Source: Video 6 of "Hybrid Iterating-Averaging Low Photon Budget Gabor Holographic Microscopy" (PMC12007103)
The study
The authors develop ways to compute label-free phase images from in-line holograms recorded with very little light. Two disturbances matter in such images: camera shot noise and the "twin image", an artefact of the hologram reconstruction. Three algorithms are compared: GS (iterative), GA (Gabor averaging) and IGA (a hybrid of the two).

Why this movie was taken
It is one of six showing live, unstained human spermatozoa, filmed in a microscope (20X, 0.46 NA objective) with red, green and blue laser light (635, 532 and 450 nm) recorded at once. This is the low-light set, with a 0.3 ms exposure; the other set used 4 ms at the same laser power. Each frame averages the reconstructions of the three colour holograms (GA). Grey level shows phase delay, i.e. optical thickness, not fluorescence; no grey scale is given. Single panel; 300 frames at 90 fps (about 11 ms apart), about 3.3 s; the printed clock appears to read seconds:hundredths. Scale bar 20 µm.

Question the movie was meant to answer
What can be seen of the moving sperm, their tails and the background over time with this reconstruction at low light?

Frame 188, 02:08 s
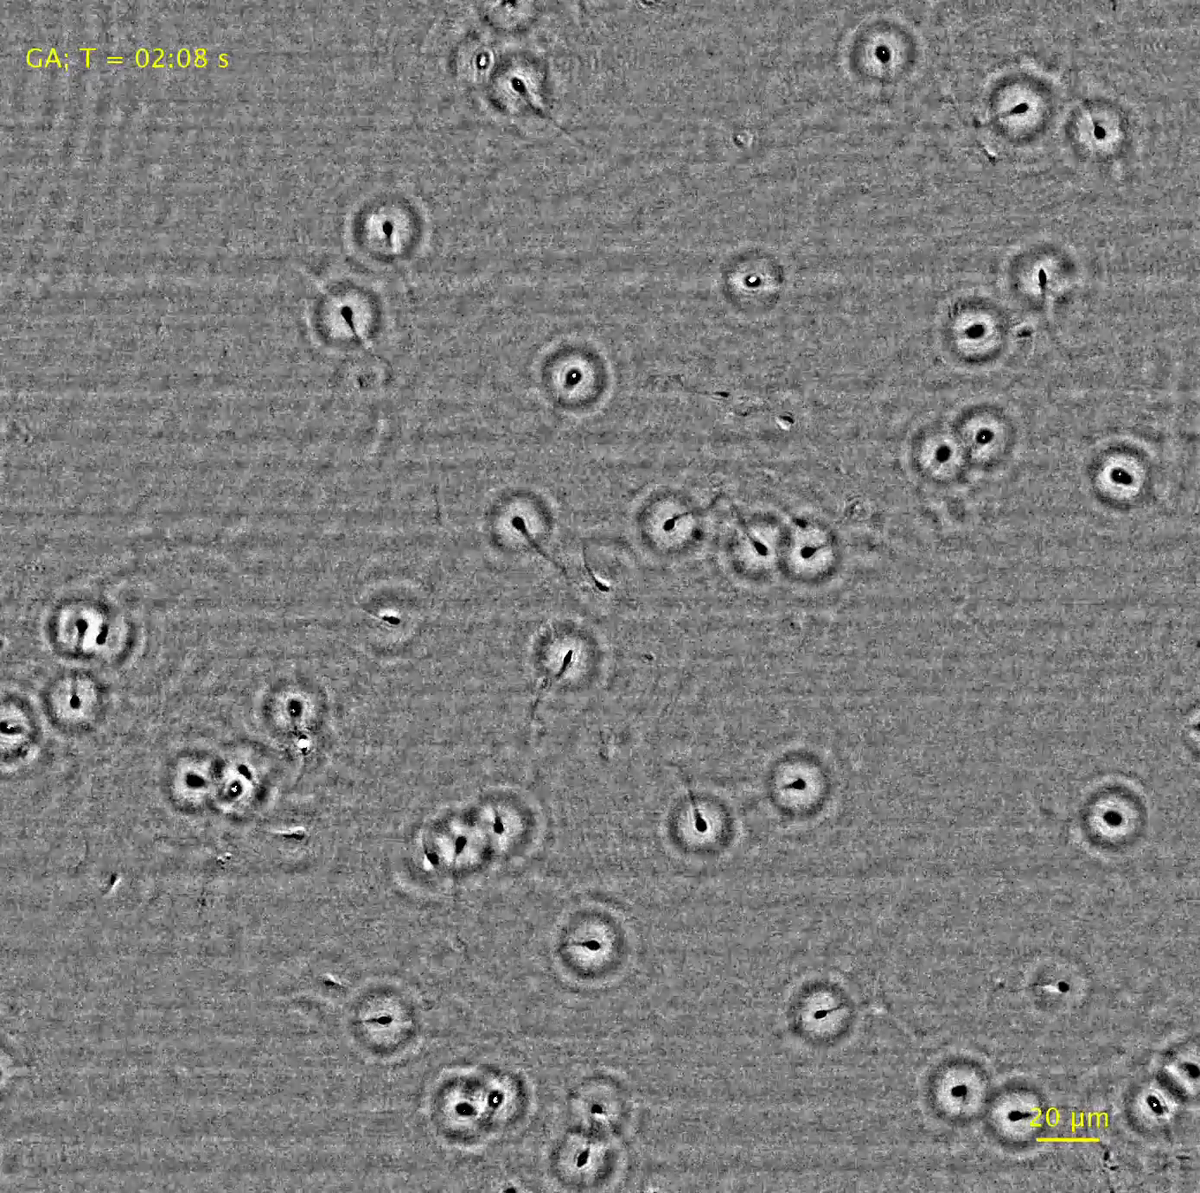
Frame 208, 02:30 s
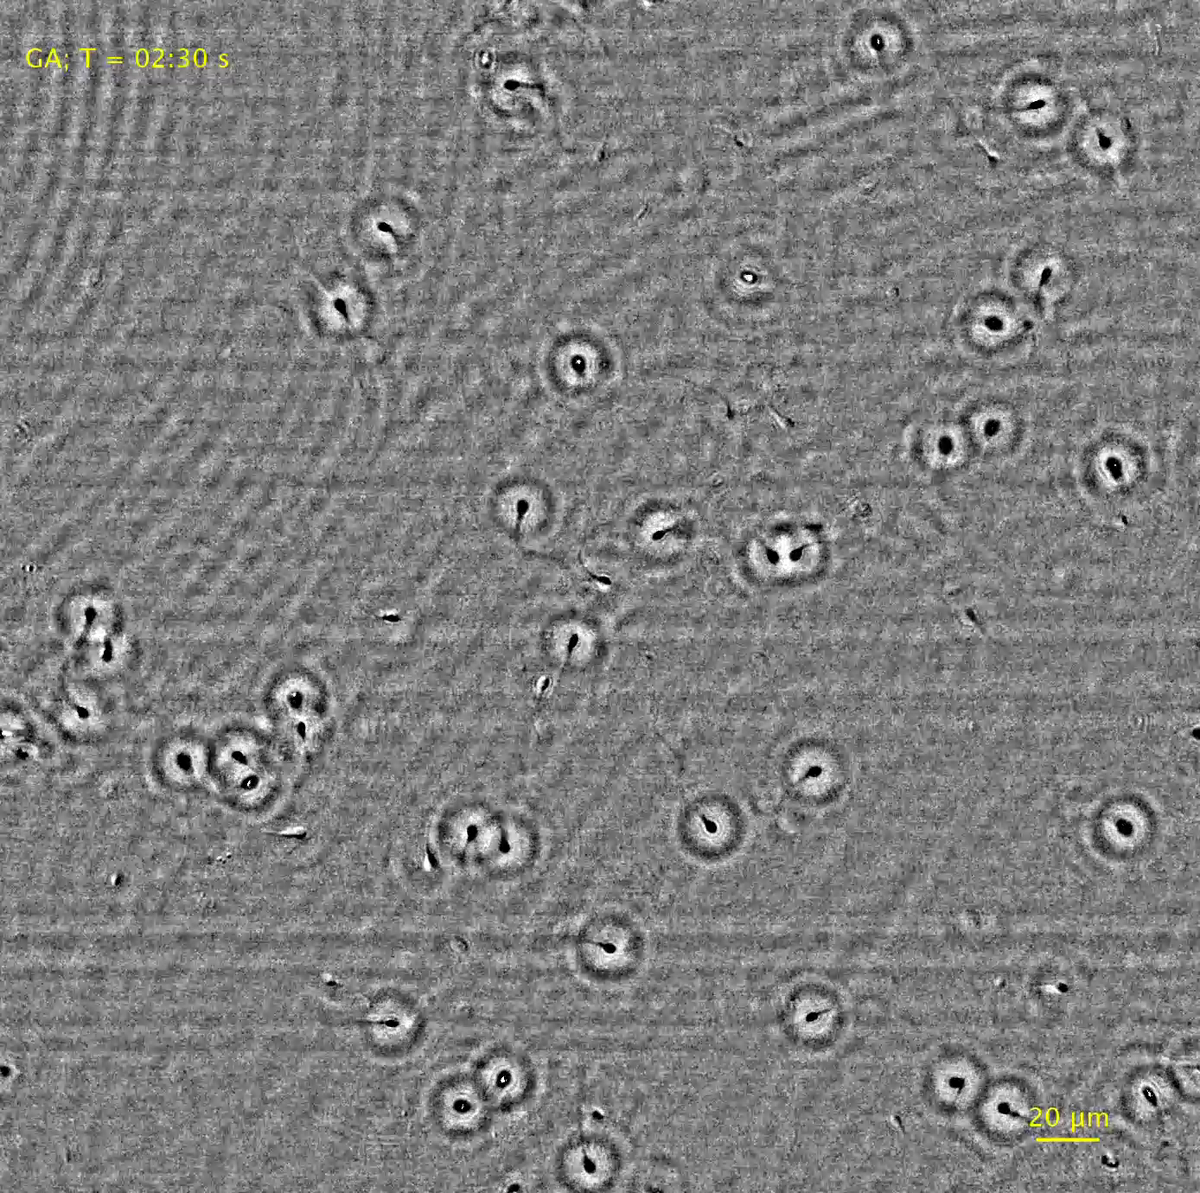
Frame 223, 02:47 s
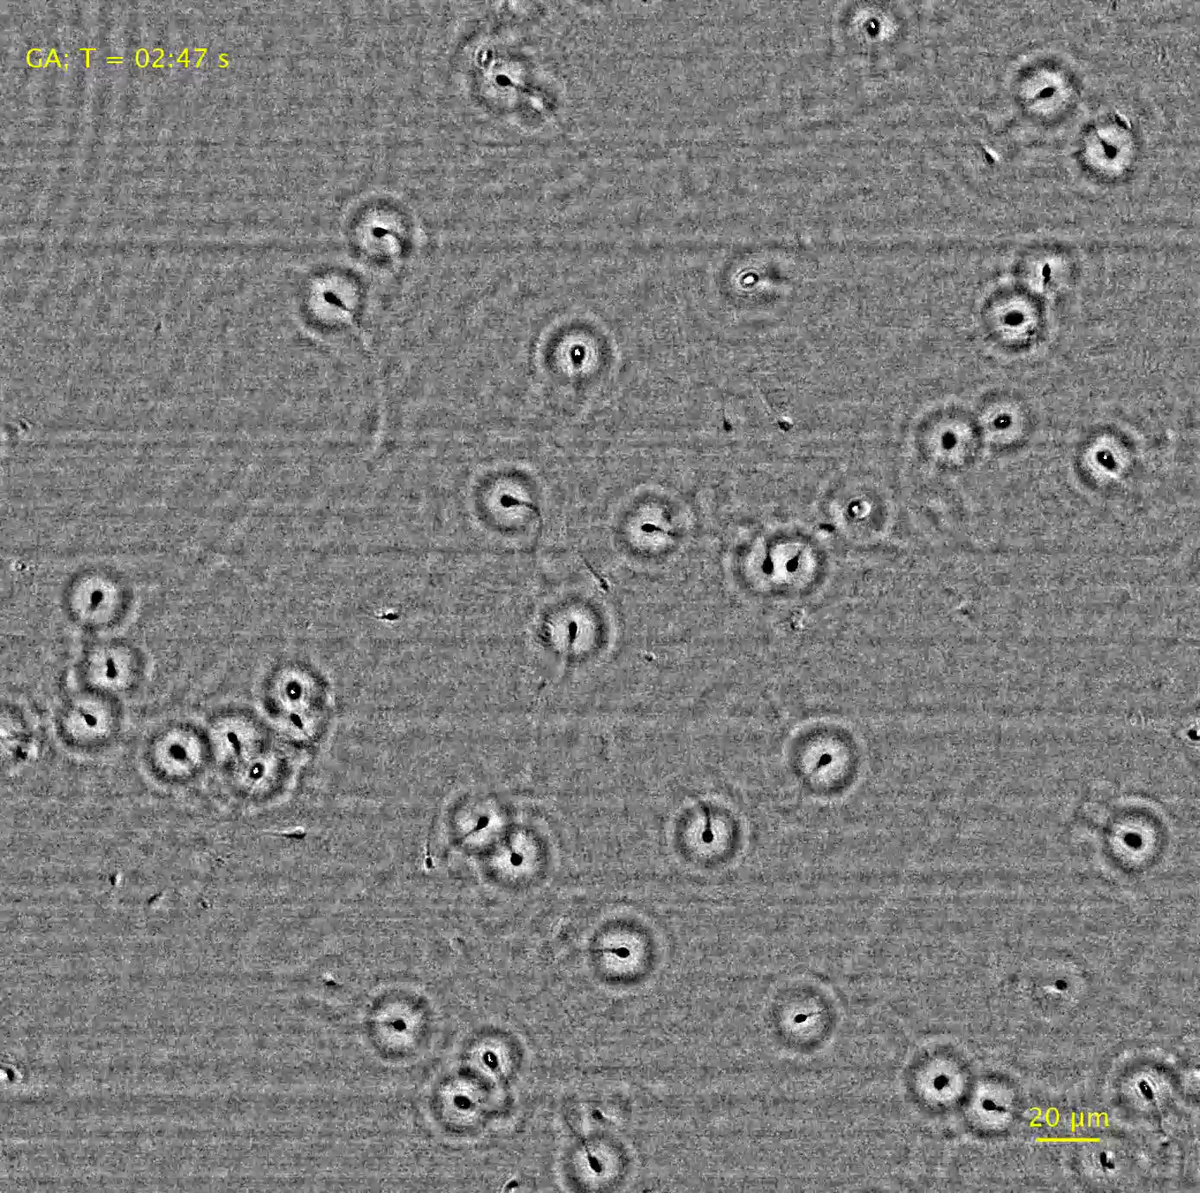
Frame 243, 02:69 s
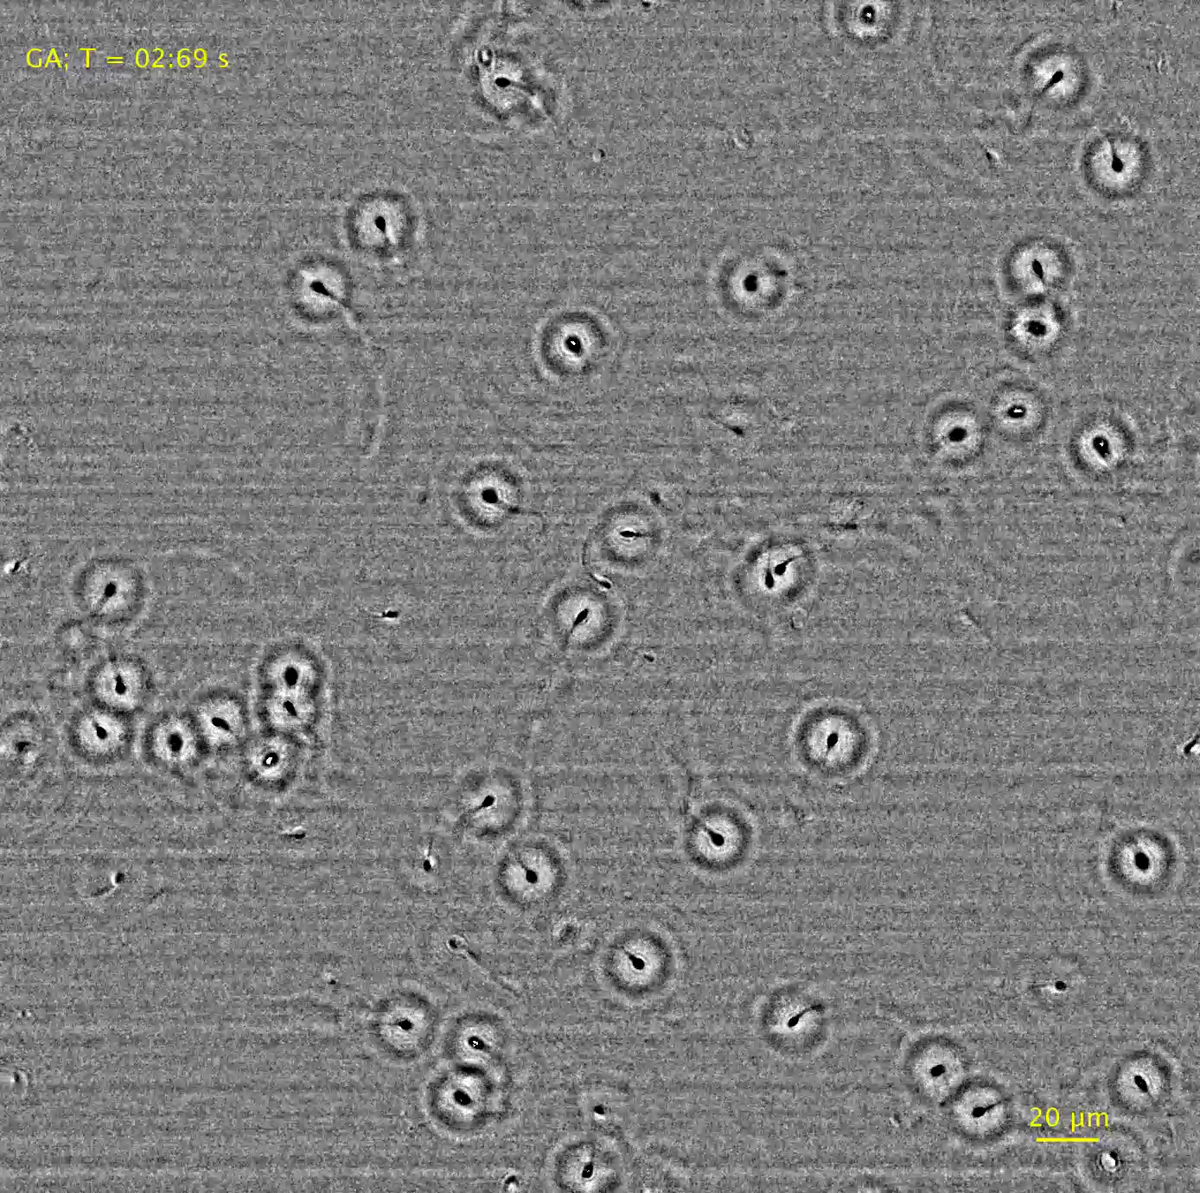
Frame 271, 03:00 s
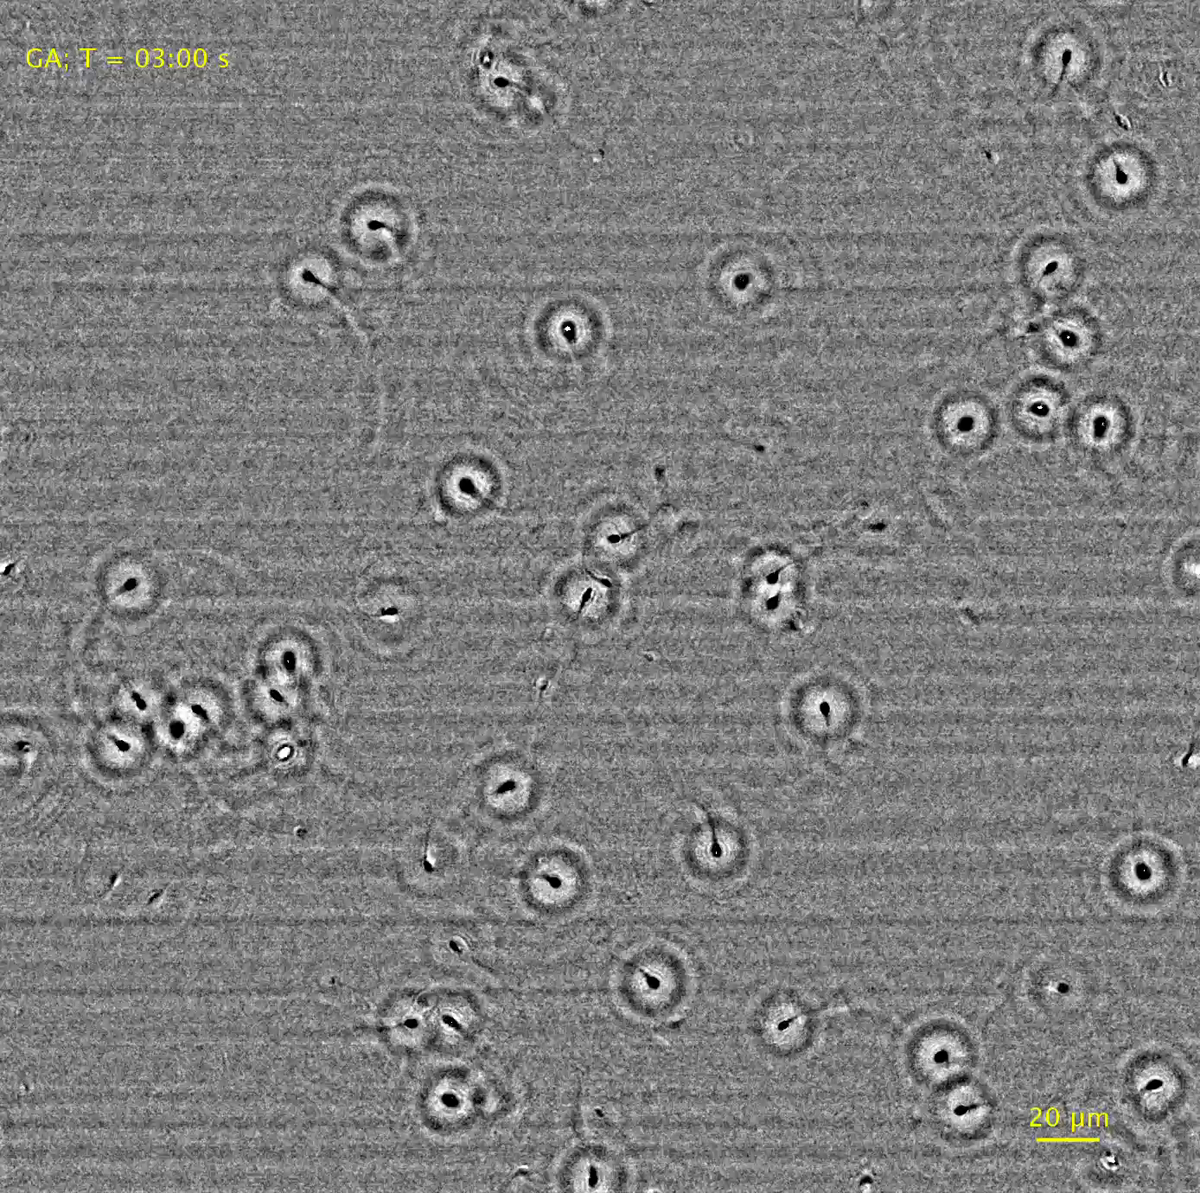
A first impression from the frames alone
One head goes from bright-centred to a full bright disc over about 1 s and then nearly stops. Seen: by about 2:10-2:30 this head has a bright oval centre. By about 2:90 it is almost wholly bright and has lost its broad ring. At 3:18-3:26 it is a round bright disc with tight concentric rings, and from about 3:17 it hardly moves. Other bright centres mostly last 0.02-0.05 s, so a one-second, largely one-way trend is different, although it partly darkens near 3:06-3:11 and becomes oval again at the end. Inference: the head may be turning end-on, nose toward or away from the glass, while leaving the focal plane. Phase wrapping or defocus is a rival. Swelling or acrosomal change is possible in principle but not supported.

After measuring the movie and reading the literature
Tilting sperm head flips from black to white
One sperm head turns from black to white and partly back over about a second, most likely because it turns its thick direction toward the light and the phase measurement overflows, though its true angle and depth could not be measured.

What cannot be tested comes first. The pose and depth of this sperm are unknown: raw holograms, separate colours and unwrapped phase are not available here, and the movie's grey is clipped at ±0.25 rad. The cause below is therefore inferred, for one cell.

What is seen is solid. A head in the lower-left group, black like other heads, acquires a white core that grows from a few pixels near frame 215 to 15 by the 240s, then reaches about 80 and later 105 pixels, roughly 10 square micrometres. All 3 of 3 reconstructions of this recording agree (r about 0.94), so noise or the twin-image weakness of this method did not make it. Two parts of the first description fail. The change is not one-way: the core almost vanishes at frames 277-280 and regrows in about a tenth of a second. The cell does not nearly stop: its last 14 frames run at 15 µm/s, within its earlier 12-31 µm/s. Nor is it alone: five other heads, two here and three in the separate 4 ms recording, show a large white core, and four of them visibly shrink it or turn black again.

The best reading is phase wrapping. Phase comes from an arctangent with no unwrapping described, and a white patch sits inside a black rim with an abrupt step. A flattened head delays light more when turned on edge or on end. In my simulation such heads gave white cores, with moderate defocus supplying discs as large as the observed one, while flat heads gave none within 15 µm of focus.

Several results cut against a simple tilt. In focus, tilted heads gave only small cores, and none at negative defocus. Flat heads also whitened when 30-60 µm out of focus. The outlined footprint grew with the core (r=0.83), whereas an end-on head should look smaller. Some comparison heads were white with neck or tail lying in the image plane. So defocus contributes, and a true end-on pose is only one option. Defocus alone remains possible at about 20%, though it would need depth changes of hundreds of µm/s to explain the quick dip, which I infer is too fast for this cell.

The source paper does not report it; Figure 6 and the graphical abstract show only black heads. The mechanism is established: bovine sperm holography tracks head spin by wrapping events when the thick side faces the light (PMC6199306). What remains is one longer example in human sperm, useful as a caution that a white head need not mean low optical thickness.

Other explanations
Defocus alone with a flat head: about 20%. For: rings, growing footprint, and whitening of flat heads in simulation beyond +30 to +45 µm; contrast inversion with focus is documented in human sperm (PMC10729817). Against: it would need tens of µm of depth change in the 8-10 frames of the dip and recovery, several hundred µm/s, whereas the lateral speed is 12-31 µm/s (inference).

Neighbour, debris or tail overlap: about 5%. For: the crowded group before frame 230 and clutter nearby. Against: largest disc when the head is isolated.

GA twin-image or shot-noise artefact: about 1%. Against: GS and IGA agree.

Ghost from subtracting the 300-frame mean: about 1%. Against: the head keeps moving.

Swelling or acrosomal change: about 2%, not directly tested. Against: reversal in about 0.1 s and the same look in 5 other heads.

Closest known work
Nearest: PMC6199306 (opened), bovine sperm, lensless in-line holography: a phase-wrapping event occurs when the thick side of the head aligns with the light source, and successive events give head orientation and spin. Same proposed mechanism; differs in species, two-view set-up and periodic spin. Left as new: only one longer, two-pulse example in human sperm, cause unproven.

PMC10729817 (opened): human sperm head contrast inversion with focus and inclination in bright field; same organism and look, different optics.
PMC8940907 (opened): human sperm head height by holography; no such flip in passages read.
PMC9030059 (opened): sperm refractive-index imaging and modelling; little relevant in passages read.
PMC6023239 (abstract only): mouse sperm rolling by holography.

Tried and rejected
Fill-holes segmentation failed when the core opened the rim; replaced by centroid tracking with core and rim rays. First census printed nothing; rerun. GA core values at frames 150-160 are contaminated by touching heads. My first claim that a flat head never whitens was too wide: it holds within ±15 µm and fails beyond about +30 µm. Optical volume cannot be integrated from clipped grey. Single-frame large cores in the census were not counted as heads.

